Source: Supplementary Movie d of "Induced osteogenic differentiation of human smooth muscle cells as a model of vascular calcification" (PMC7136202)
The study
The authors isolate primary smooth muscle cells from diseased human arteries, compare them with commercial cells from a healthy coronary artery, and test how culture media affect their marker expression, contractility, proliferation and osteogenic differentiation.

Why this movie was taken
It belongs to a set testing contractility, in which cells receive 10 µM carbachol, a contraction stimulus, in the medium they were expanded in. By its letter it should be donor ID4 (carotid stenosis), in DMEM plus supplements (FGF, EGF, insulin, ascorbic acid); the donor is inferred from the order of the movies and is not printed in the frames. Single field, greyscale transmitted light, with no fluorescent marker; 5× or 10× objective, 37 °C and 5% CO2. The methods mention marking the membrane of single cells, but no outline is visible in the first and last frames. The printed clock runs from 0 to about 14 min 5 s; the exact moment of carbachol addition relative to the first frame is not stated. Scale bar 250 µm.

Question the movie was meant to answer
Does the area or shape of individual cells change during about 15 min with carbachol, and if so, in which cells and by how much?

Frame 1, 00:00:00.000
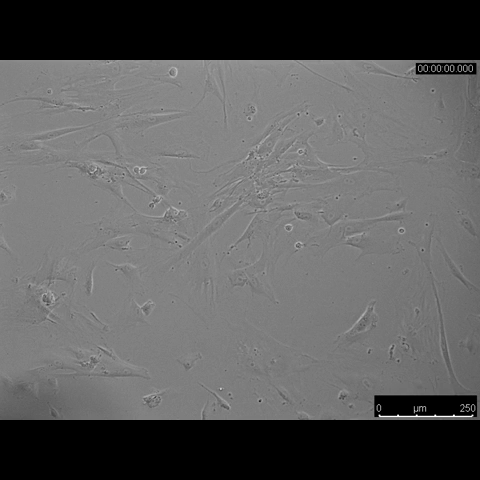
These are primary smooth muscle cells, probably from a stenosed carotid artery, growing attached to a dish instead of wrapped around a vessel. In smooth muscle generally, carbachol activates muscarinic receptors; M3 receptors signal through Gq and IP3 to release stored calcium. Calcium-calmodulin then switches on myosin light chain kinase, and myosin pulls on actin filaments anchored at adhesions, while RhoA/ROCK signalling can prolong the tension. The experiment asks whether these cells still have enough of that machinery to shorten or lose area within 15 minutes. FGF and EGF often push cultured smooth muscle toward a proliferative, less contractile state, so a weak response is plausible, and firm adhesions could let tension rise without visible shortening.

At clock zero the culture is sub-confluent and mixed. Some cells are long spindles, one more than 300 µm from tip to tip; others are broad and so thin that their margins barely show, with faint lengthwise striations that are probably stress fibres. Smaller angular cells sit in the gaps, and cells overlap in a central cluster. Most remain spread and attached, though bright rounded bodies suggest a few detached or dying cells. This frame is the reference for shape; it cannot show whether carbachol has already acted.

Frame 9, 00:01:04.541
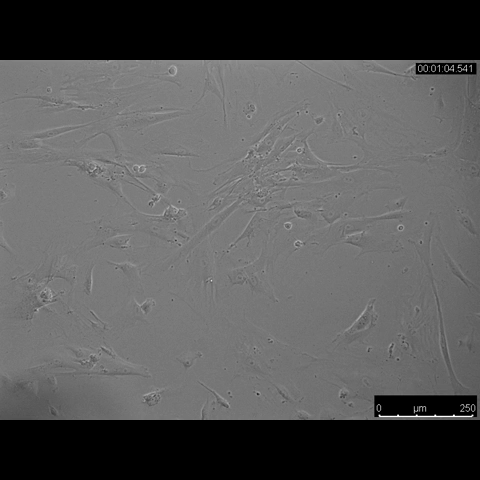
One cell pulls in sharply while most of the culture holds its shape. The broad, thin cell carrying a granular cluster, at the edge of the culture, has withdrawn its lower corner by some tens of micrometres in about a minute. The crossed processes there are gone, replaced by a taut, inward-curving edge, and the granular cluster has moved about 7 µm away from the released corner while the cell's upper margin stays put. That is too fast for ordinary crawling, so myosin tension probably overcame adhesions at this corner and the cell recoiled. Calcium-driven myosin activation by carbachol would fit, but a spontaneous release of a strained edge would look the same.

A second, gentler movement starts beside the central cluster: the cell spanning the gap there draws its free edge back by about 5 µm, and an edge that was faint in its middle becomes one continuous concave arc. The neighbouring small spindles, the triangular cell and the very long spindle keep their lengths; their slight common displacement is field drift. Any response is therefore patchy: the other cells may lack receptors or contractile machinery, or develop tension against firm adhesions.

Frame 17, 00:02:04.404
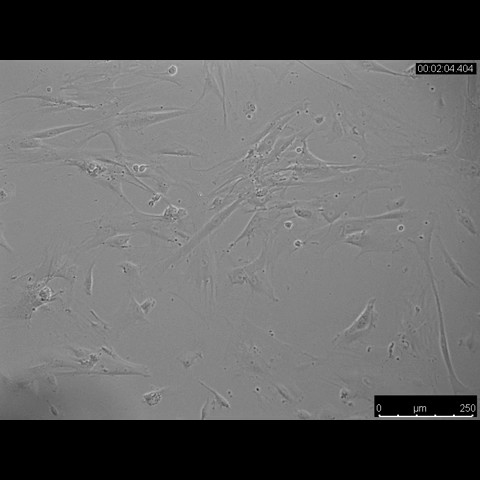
Contraction reaches a second isolated cell: one of the small angular cells near the middle of the culture's left half lets go of its tail. The tapered process toward the granular broad cell, roughly 40 µm long a minute ago, is gone, and two dense beads sit at the stump, as expected when a stretched process recoils and its contents bunch up. The rest of the cell keeps its footing, so one tip adhesion probably failed under myosin tension. Carbachol could have raised that tension, but untreated motile cells also retract their tails abruptly.

The earlier movements continue more slowly. The granular cluster of the broad cell shifts another 4 µm or so, and the concave edge beside the central cluster draws back about 5 µm more. Such smooth, continuing withdrawal looks more like sustained pull by a cell still partly anchored than like a single snap. The long spindle, the fine curved process and the branched cell of the cluster keep their lengths and attachment points, so there is no coordinated shortening; these cells are either unresponsive or tensing isometrically, which shape alone cannot distinguish.

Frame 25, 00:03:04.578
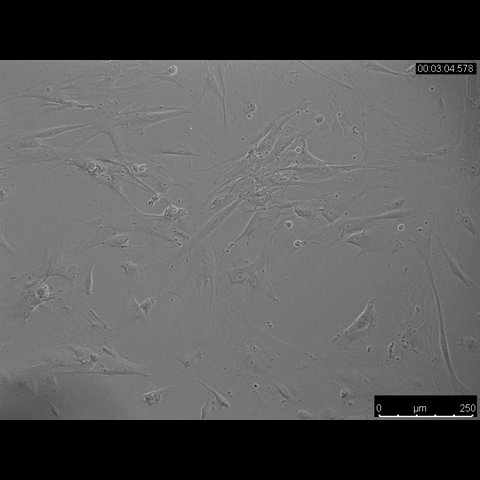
The granular broad cell goes on contracting during this third minute. Its granular cluster moves about another 9 µm away from the corner released earlier, the largest step so far, its lower flank narrows to a distinct point, and its upper margin stays in place. The cell body is therefore being drawn toward its remaining anchors, probably by continuing myosin tension, instead of resting after one recoil. The concave edge beside the central cluster also draws back, by about 3 µm, a smaller step than in the two minutes before. Two cells far apart thus pull in steadily over the same minutes, which would suit a stimulus shared through the medium, such as carbachol; disturbance from handling the dish could do the same.

The angular cell does not rebuild its lost tail, as expected after a tip has let go. The very long spindle, the slim cell beside it and the triangular cell nearby keep their tips and widths, as do the spindles entering the central cluster. The contraction therefore stays confined to a few cells, although force carried by firm adhesions would remain invisible in the others.

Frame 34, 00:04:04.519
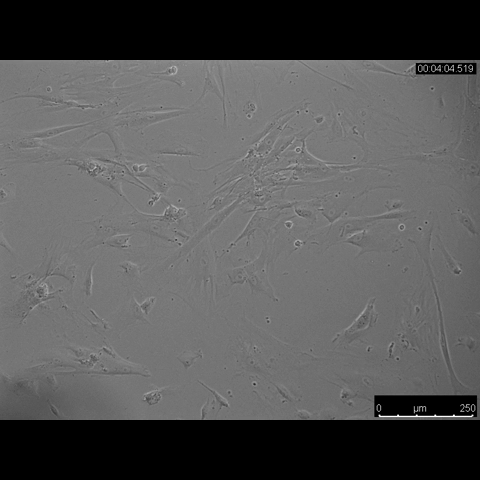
The slim spindle beside the very long one now contracts abruptly: its lower tip lets go and recoils toward the cell body by about 60 µm, leaving the cell at least a third shorter within a minute. The tail had reached the edge of the field, so the true loss may be larger. The freed end has bunched into a dense, blunt knob, as expected when a stretched tail snaps back and its cytoplasm and membrane pile up, while the opposite tip stays in place. Actomyosin tension probably exceeded the strength of the adhesions at that one end. The adjacent very long spindle and the triangular cell keep their outlines, so this is not field drift.

This cell had held its length for three minutes. A delayed recoil could reflect carbachol-driven tension, perhaps sustained by ROCK, gradually loosening an adhesion, but normal tail release in a migrating cell would look the same. The granular broad cell and the concave edge beside the central cluster are slowing, each moving about 2 µm or less this minute. Steady withdrawal is therefore fading while abrupt failures remain isolated and unsynchronised.

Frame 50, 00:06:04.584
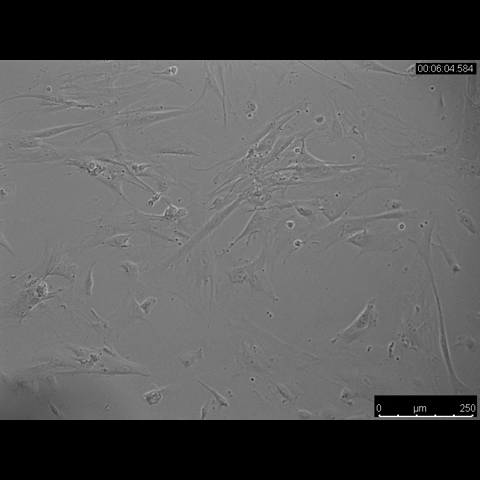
The culture mostly goes back to holding its shape, with no new large recoil in these two minutes. The granular broad cell, which had been drawing in since the start, now nearly stops, with its granular cluster moving only about 2 µm and its lower edge staying taut. The concave edge beside the central cluster creeps back by about 2 µm. Both slow smoothly, as expected when tension comes into balance with the adhesions that remain.

The slim spindle that snapped back stays short. Its free end does not re-extend, and the blunt knob looks smaller and less refractile, so the bunched cytoplasm is probably settling back into the cell body.

One pair of cells does the opposite of contracting. The two small rounded bodies touching each other in the group above the granular broad cell have been losing their bright halo since about the fourth minute, and the right-hand one becomes tapered. They are probably flattening onto the dish, as daughters do after division, although the division itself was not seen. The small V-shaped cell, the very long spindle and the central spindles keep their outlines, so there is no culture-wide contraction.

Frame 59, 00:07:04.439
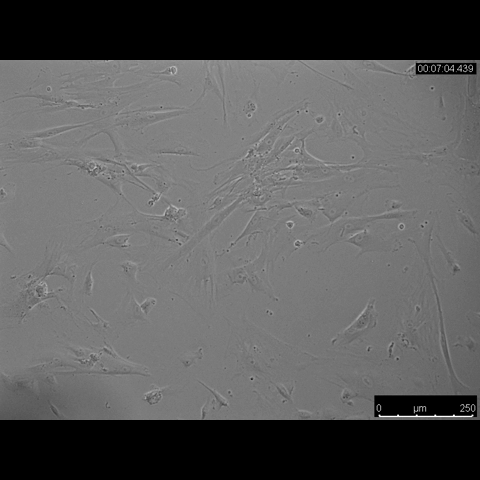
The culture stays mechanically quiet through the seventh minute, apart from one small adjustment in the angular cell that lost its tail earlier. The faint, fan-like foot on its far side from the lost tail becomes a straight, dense edge within this minute. Having lost one anchor, the cell probably now carries more of its tension along this side, so that the foot is pulled taut and thickens; a ruffle folding back would look similar.

In the central cluster, the long spindle, the fine curved process and the branched cell beneath keep their lengths and attachment points. The very long spindle also stays extended, and the granular broad cell keeps its taut edge. Any carbachol-driven tension must be balanced by adhesions, or be too weak to change shape; these images cannot separate the two.

The slim spindle remains short with a blunt end, neither re-extending nor drawing in further. Spreading and protrusion go on elsewhere: a short spindle near the lower margin now has a forked end, probably a new local protrusion, the small spindle beside the granular broad cell begins to broaden, and the rounded pair loses more of its bright halo as it flattens.

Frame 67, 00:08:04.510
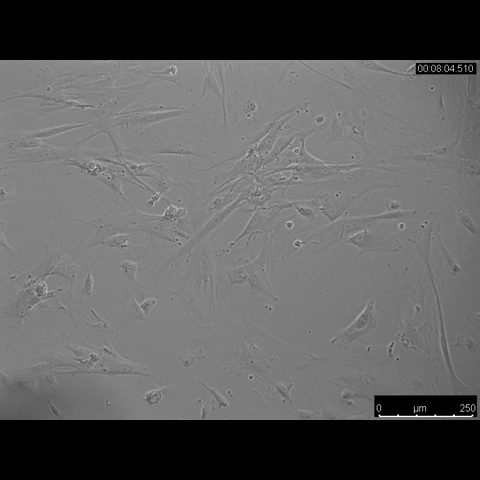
Contraction stays at rest through the eighth minute, with no new recoil and no coordinated shortening; the cells that change are spreading. The small spindle beside the granular broad cell turns from a slim crescent into a wider, flatter body while keeping its lower end. The right-hand member of the formerly rounded pair stretches further into a tapered shape. Spreading in these cells while their neighbours hold still argues against a general rise in tension strong enough to round cells up, although each cell may respond differently.

The granular broad cell keeps its inward-curved edges. In the neighbouring group, the thin strands between cells stay taut and do not shorten. These strands are probably drawn-out processes under steady tension, so holding their length suggests that pull and adhesion are matched, although it does not show that carbachol set that tension.

The slim spindle has not re-extended since its tail let go. Its blunt end looks slightly less dense, consistent with bunched cytoplasm redistributing, though focus could contribute. By eight minutes, the abrupt retractions remain isolated events and do not establish a sustained population response.

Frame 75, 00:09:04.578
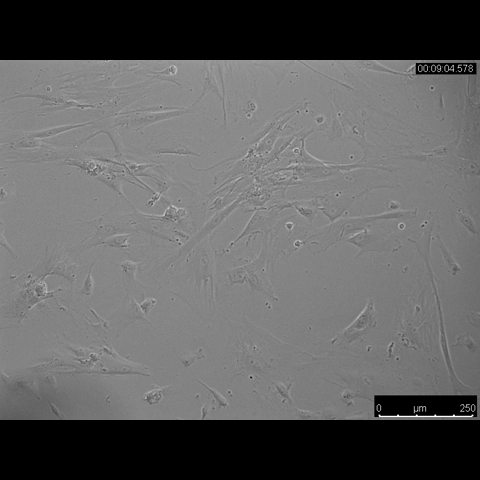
The culture stays at mechanical standstill through the ninth minute: no cell visibly detaches, recoils or shortens. In the central cluster, the long spindle, the fine curved process and the branched cell below keep their tips. The cell spanning the gap beside the cluster keeps its smooth, inward-curved edge, which now moves by less than a micrometre after drawing back 5 µm a minute at the start. Such a concave edge is usually held by tension between fixed adhesions, so its coming to rest suggests that pull and anchorage are now balanced there. It does not show whether carbachol raised the tension.

The slim spindle remains short and blunt-ended five minutes after its tail let go, and the granular broad cell has not spread back into the corner it gave up. Neither retraction has reversed, but they arose differently: the spindle failed at one tip in a single step, whereas the broad cell drew in progressively over about four minutes and then stopped. The formerly rounded pair keeps its new, flatter, tapered shape, so growth and spreading continue beside the cells that have pulled in.

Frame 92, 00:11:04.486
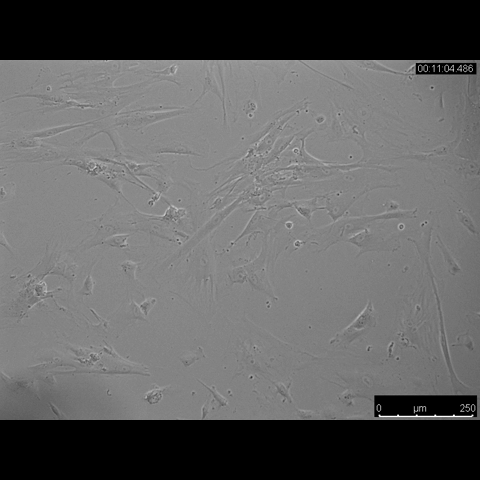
The culture still shows no collective contraction over these two minutes; what moves is local, at the edges of single small cells. Just below the central cluster, a thin margin between a small angular cell and its right-hand neighbour draws back into an arch, leaving a straight, sharp strand stretched between the two cells. It is present by about ten minutes and persists at eleven. The margin itself has moved, so this is more than sharper focus; the strand is probably a process or retraction fibre pulled taut between two anchored cells. The neighbour still keeps its pointed lower corner. The small cell to the right of the very long spindle changes outline too, with a more clearly defined body and a thin arm toward the spindle, probably ordinary edge remodelling.

The very long spindle keeps its tips and length. The triangular cell keeps its length nearly unchanged, but its upper tip narrows to a thin spike, so a smaller footing there now holds the same end. The slim spindle stays short, its freed end broader and less dense, consistent with the recoiled cytoplasm settling. Eleven minutes in, a strong, delayed shortening looks less likely in most cells, but isometric tension remains possible.

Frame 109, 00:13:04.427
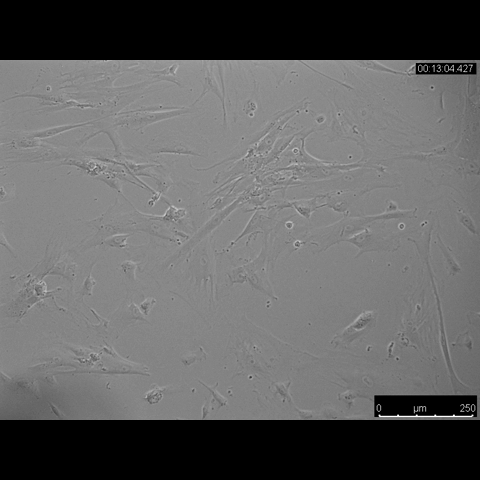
Contraction returns in a burst: three cells give way within two minutes after a long quiet spell. By the twelfth minute, the triangular cell has lost its pointed upper tip, about 30 µm long, leaving a blunt, granular end while its lower tail stays spread. Over the same minute, the cell joined by the taut strand to the small angular cell below the cluster loses its sharp lower corner and rounds off; by the thirteenth it has drawn into a compact body around its nucleus. The strand itself holds, so the cell probably pulled toward its surviving anchor. In that last minute, a long process of the central cluster also retracts by some tens of micrometres to a knobbed tip.

Myosin tension outlasting adhesions fits all three. Sustained carbachol/ROCK signalling could cause this, but so could ordinary tail release. My suggestion that delayed shortening was becoming unlikely was too strong, although the very long spindle and most other cells still hold.

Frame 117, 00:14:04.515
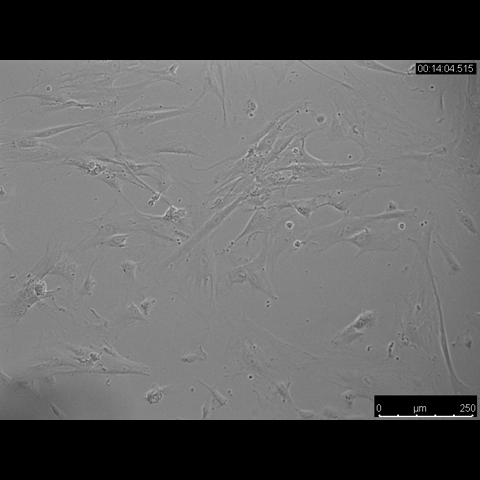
The burst fades without a new large recoil, but some cells are still drawing in. The cell held by the taut strand condenses further into a narrow, sharp-edged band, and the triangular cell, still blunt at its upper end, now hollows out along its lower flank as a thin sheet there withdraws toward the body. Loss of the upper tip probably shifted load onto that flank. Between the granular broad cell and the lower margin of the field, a thin, low-contrast cell also pulls in its lower corner by roughly 10 µm. Neighbouring cells such as the V-shaped cell and the very long spindle show no such change, so these are real local movements and not a focus change. The retracted process of the central cluster keeps its knobbed tip and does not re-extend.

By 14 minutes, a handful of cells have shortened or lost a process, first in the opening four minutes and again after eleven, while the very long spindle and most others have kept their length. That suggests a weak, uneven shape response to carbachol, probably limited by reduced contractile differentiation or firm adhesion. Without untreated cells, ordinary tail release remains an equally good explanation.

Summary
In smooth muscle, muscarinic Gq-calcium signalling activates myosin light chain kinase, and RhoA/ROCK can sustain tension. Whether a cultured cell shortens depends on whether myosin's pull exceeds its grip on the dish. Here adhesion mostly won. Withdrawal came in two phases. From the first minute to about 4:04 the granular broad cell gave up a corner and then drew its body in by about 22 µm, and the concave edge beside the central cluster retreated about 14 µm, both slowing smoothly. A small angular cell lost a 40 µm tail by 2:04, and between 3:04 and 4:04 the slim spindle released one tip and recoiled about 60 µm, over a third of its visible length. From 4:04 to 11:04 changes were small, and some cells spread: a touching rounded pair flattened and a small spindle broadened. Between 11:04 and 13:04 the triangular cell lost its upper tip, the strand-linked cell collapsed, and a central-cluster process retracted; smaller withdrawals continued to 14:04. The very long spindle and most other cells kept their length, although isometric tension would be invisible. Receptors, calcium and myosin activity were not observed.

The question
The movie answers partly. Shape clearly changes by withdrawal in about seven cells or processes, with one or two lesser cases. The clearest is the slim spindle: compare 3:04 with 7:04. The granular broad cell and the concave edge differ between 0:00 and 4:04, the angular cell between 1:04 and 2:04, and the triangular and strand-linked cells between 11:04 and 14:04. Abrupt losses are roughly 25–60 µm in length. The slim spindle's visible area falls by roughly a third; faint margins and absent outlines prevent reliable percentages in the others. Most cells, including the very long spindle, show no measurable shortening. Attribution to carbachol is not answered: the addition time is unknown and no untreated control is shown. The early, decaying phase would suit a response to the drug, but also settling after handling.

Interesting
1. Two kinds of withdrawal appear. The slim spindle fails at one tip in a single step, keeps its opposite tip and does not re-extend over ten minutes, which suggests one adhesion giving way. The granular broad cell and the distant concave edge instead pull in together over the first minutes and slow down, which looks more like sustained contraction. Confidence is fairly high for the movements, low for their trigger. Test: image paxillin and calcium together from before carbachol is added, with vehicle, atropine and ROCK-inhibitor controls.

2. The cell below the central cluster collapses while its strand to a neighbour holds. The strand appears as the margin between them withdraws into an arch, two to three minutes before the collapse. It may carry force between cells, so one cell's pull could load another. Confidence is moderate for the order, low for force transfer. Test: cut the strand by laser and measure recoil; stain for N-cadherin and actin.

3. Long spindles mostly hold while some smaller or thin-margined cells give way. On compliant gels, carbachol does reduce the area of isolated vascular smooth muscle cells, and atropine blocks this (PMC8830533), so a rigid dish may hide contraction and let shape report weak adhesion more than contractile strength. Confidence is low: few cells responded, and the slim spindle is an exception. Test: traction force microscopy with carbachol, then stain the same cells for smooth muscle myosin heavy chain, calponin and M3 receptor.

